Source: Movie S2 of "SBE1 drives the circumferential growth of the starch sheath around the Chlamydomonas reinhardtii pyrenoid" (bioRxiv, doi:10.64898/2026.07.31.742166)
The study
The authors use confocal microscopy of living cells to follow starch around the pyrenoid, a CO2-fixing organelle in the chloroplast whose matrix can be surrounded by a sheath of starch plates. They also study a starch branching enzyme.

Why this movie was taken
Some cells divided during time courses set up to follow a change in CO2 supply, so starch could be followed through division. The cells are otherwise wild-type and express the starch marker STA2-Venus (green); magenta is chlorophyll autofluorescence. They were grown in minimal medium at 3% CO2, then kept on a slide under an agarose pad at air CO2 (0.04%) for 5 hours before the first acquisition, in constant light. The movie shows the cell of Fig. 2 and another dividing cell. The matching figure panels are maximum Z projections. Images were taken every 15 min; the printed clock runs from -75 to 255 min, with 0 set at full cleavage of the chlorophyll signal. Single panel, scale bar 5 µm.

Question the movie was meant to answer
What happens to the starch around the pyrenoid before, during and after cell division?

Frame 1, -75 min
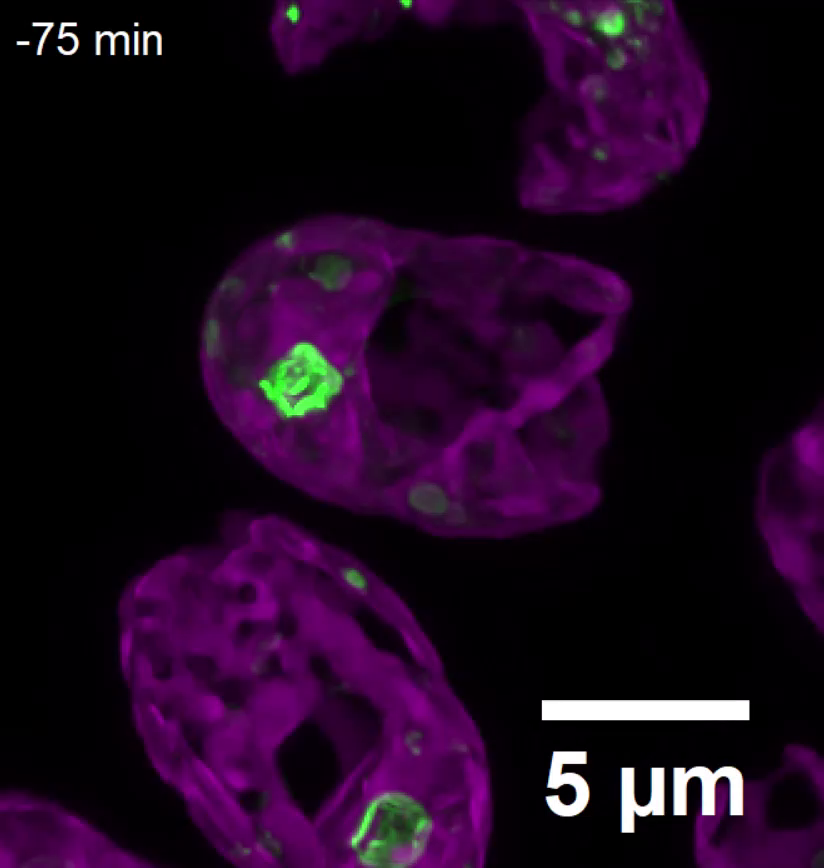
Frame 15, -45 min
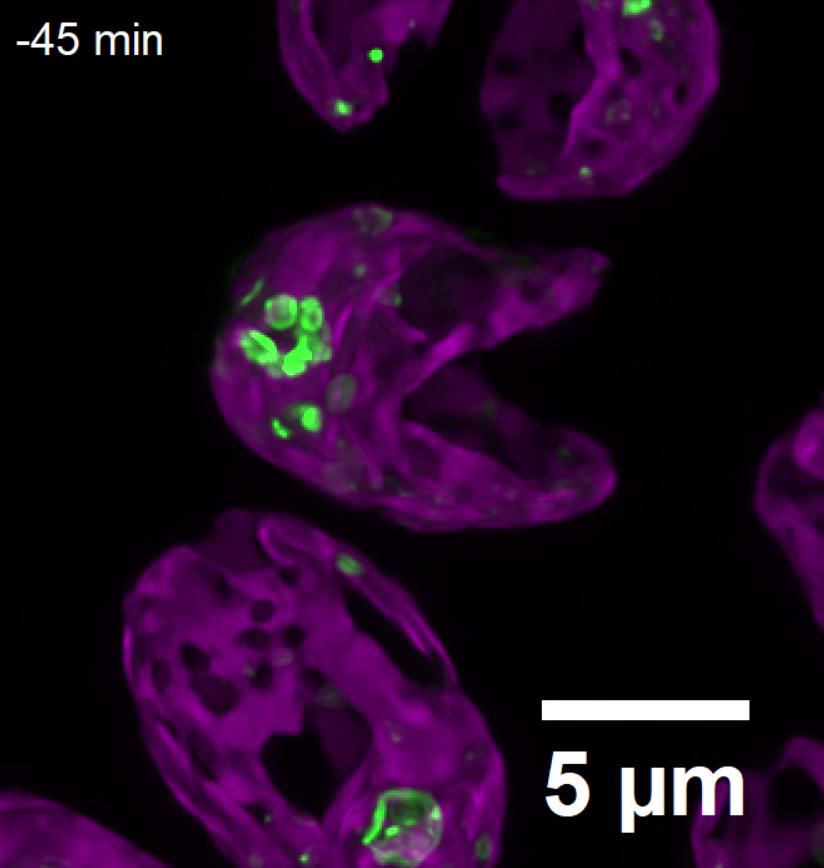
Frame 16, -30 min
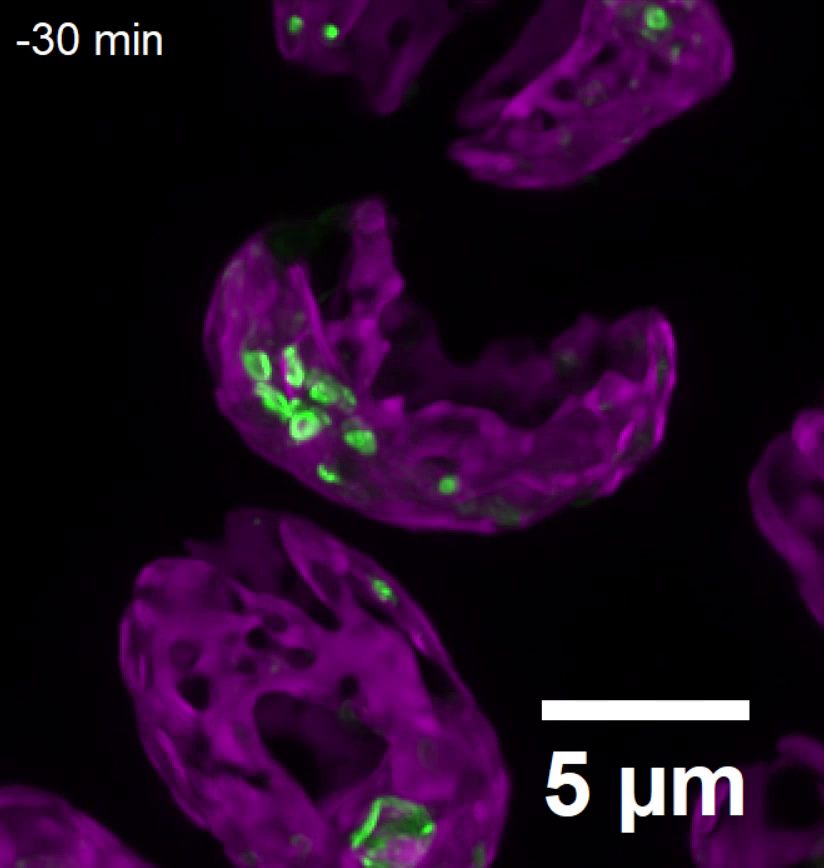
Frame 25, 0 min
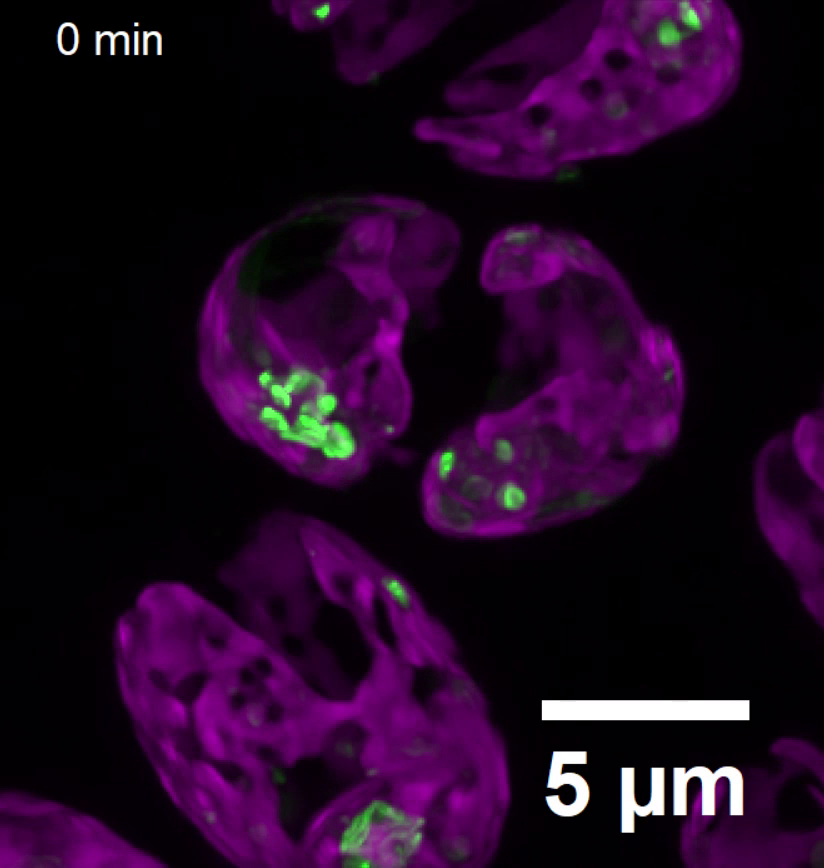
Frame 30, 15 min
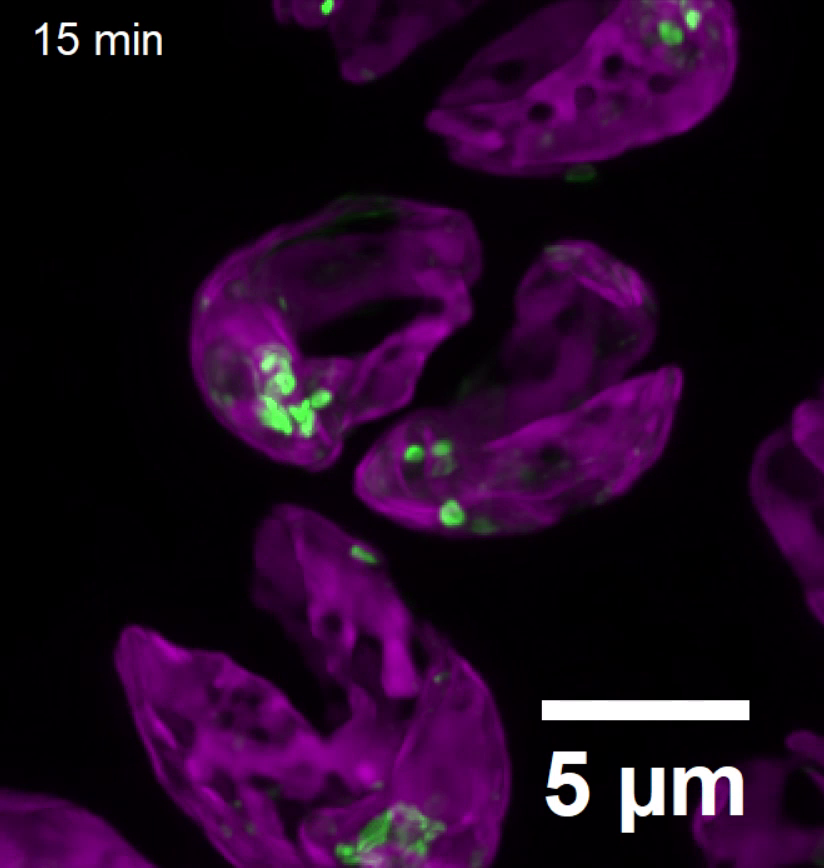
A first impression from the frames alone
The solid sheath comes apart as a set of plates before the chloroplast cleaves, with no loss of summed STA2 in the first cell. Frames: the first cell's compact shell (-75 min) loosens by -60 min, is separate rimmed bodies by -45 min and is strewn along the base by -30 min. Cleavage is complete only at 0 min. The second cell keeps a closed shell to 0 min, splays at 15 min, strings its plates out at 30 min and is cleaved at 60 min. The earlier notes found summed STA2 in the first cell no lower at -30 than at -75 min. Inference: something releases plates from the matrix or from each other well before furrow contact, so the furrow need not cut starch. Matrix dissolution, loss of a plate tether or mechanical stretching could each be the trigger.

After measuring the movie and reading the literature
Starch shell often loosens before the chloroplast splits
In two of three dividing algal cells the starch shell around the pyrenoid visibly came apart into plates about 30 to 45 minutes before the chloroplast was fully cut, as the source paper reports, while the third kept its shell through the first cut and scattered its plates just afterwards.

The pyrenoid's starch shell has to be shared out when the chloroplast divides. The first reader saw it come apart into plates before the cut in Movie S2, with no loss of summed marker, and inferred a release well before furrow contact. The cause cannot be tested here: there is no matrix marker, no z-stack and no block of constriction.

The opening is real in 2 of 3 dividing cells. In the Fig. 2 cell the plates' radius of gyration rises from 0.62 um at -75 min to 0.98 at -45 and 1.26 at -30, and one body becomes six pieces. Looseness at -60 min is visible, but its spread (0.71) is within the non-dividing range. Whole rimmed plates move apart. The second cell stays at 0.68-0.75 um until 0 min, reaches 1.06 at 30 and is split by 60 min, though the frame edge clips its shell. Shells of two non-dividing Movie S1 cells stay compact while tracked. Real images come every 15 min.

'No loss' is not established. Cell 1's sum is flat at one threshold (785 to 822) and 9% lower at another; 31% of shell pixels are clipped at first and 13% later, and a projection hides overlapping plates. In S3 the plate sum falls before cleavage.

'Well before furrow contact' is not shown. The chloroplast is already notched at -60 min, its inner face is near the shell, and a projection cannot give contact in depth.

The third cell (Movie S3) goes against the rule. Its shell is compact at first cleavage, which passes beside it (0.77 um), and scatters to 1.25 um at 10 min, before the second division. A nearby furrow was thus not enough to open this shell, and opening did not precede its first cut. Its plates then fade, but a neighbour's signal also drops, so bleaching contributes.

The likeliest cause is dissolution of the Rubisco-EPYC1 matrix that holds the plates, about 0.5, with chloroplast reshaping as helper or rival. Dissolution before each division is established (PMC13086578); its link to these plates is inferred, and cell 1's long open phase and S3's late opening count against a simple version.

The source paper already states that plates were disrupted before the furrow bisected the chloroplast, draws it in Fig. 2A, and names both causes. Left over are measurements and the timing in one S3 cell, so interest is low.

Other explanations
1) Mechanical stretching by the advancing furrow or unfolding chloroplast: for, cell 1 is already notched at -60 min and cell 2 opens as its chloroplast unfolds at 15-30 min, and in S3 scattering also coincides with reshaping after the first cut; against, S3's shell survived the first furrow beside it. About 0.35; may act with dissolution. 2) Loss of a plate tether (SAGA1/SAGA2): untested; the keyword passages of PMC13167743 showed nothing on division. About 0.05. 3) Starch degradation loosening the shell: cell 1's sum is flat at threshold 110 but 9-13% lower at threshold 150 at -30/-15 min, and S3's plate sum falls before cleavage; not excluded. About 0.1. 4) Projection making a closed shell look open: unlikely for cell 1, whose pieces lie up to about 4.5 um apart at -30 min. 5) Time in air or light: against it, 2 of 2 non-dividing S1 shells stay compact.

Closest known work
Nearest: the source paper itself (PMC13484568, opened by DOI), with the same cell, statement and two candidate causes; left over are only the measurements and the S3 timing. PMC13086578 (KEY1; passages opened): matrix dissolves before each chloroplast division, requiring KEY1; it follows matrix, not starch. PMC13167743 (SAGA1/SAGA2; keyword passages opened): anchoring of the sheath; no division result seen. The 2017 liquid-pyrenoid paper was tried as PMC5603408 and was not available, so not checked. PMC10473226 (review): seen in search only.

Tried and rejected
Constant summed STA2 as proof of no starch loss: rejected, because clipping falls from 31% to 13% of pixels as the shell opens, projection hides overlap, and threshold 150 gives a 9-13% dip. Cell 2 sums: clipped by the frame edge. Piece count as a general measure: non-dividing cell A also counts as several pieces. Furrow-to-shell distance as proof of no contact: projection only. S1 cell A from frame 242 on: seed drifted. Sharpness-filter plate signal in S3: too noisy.

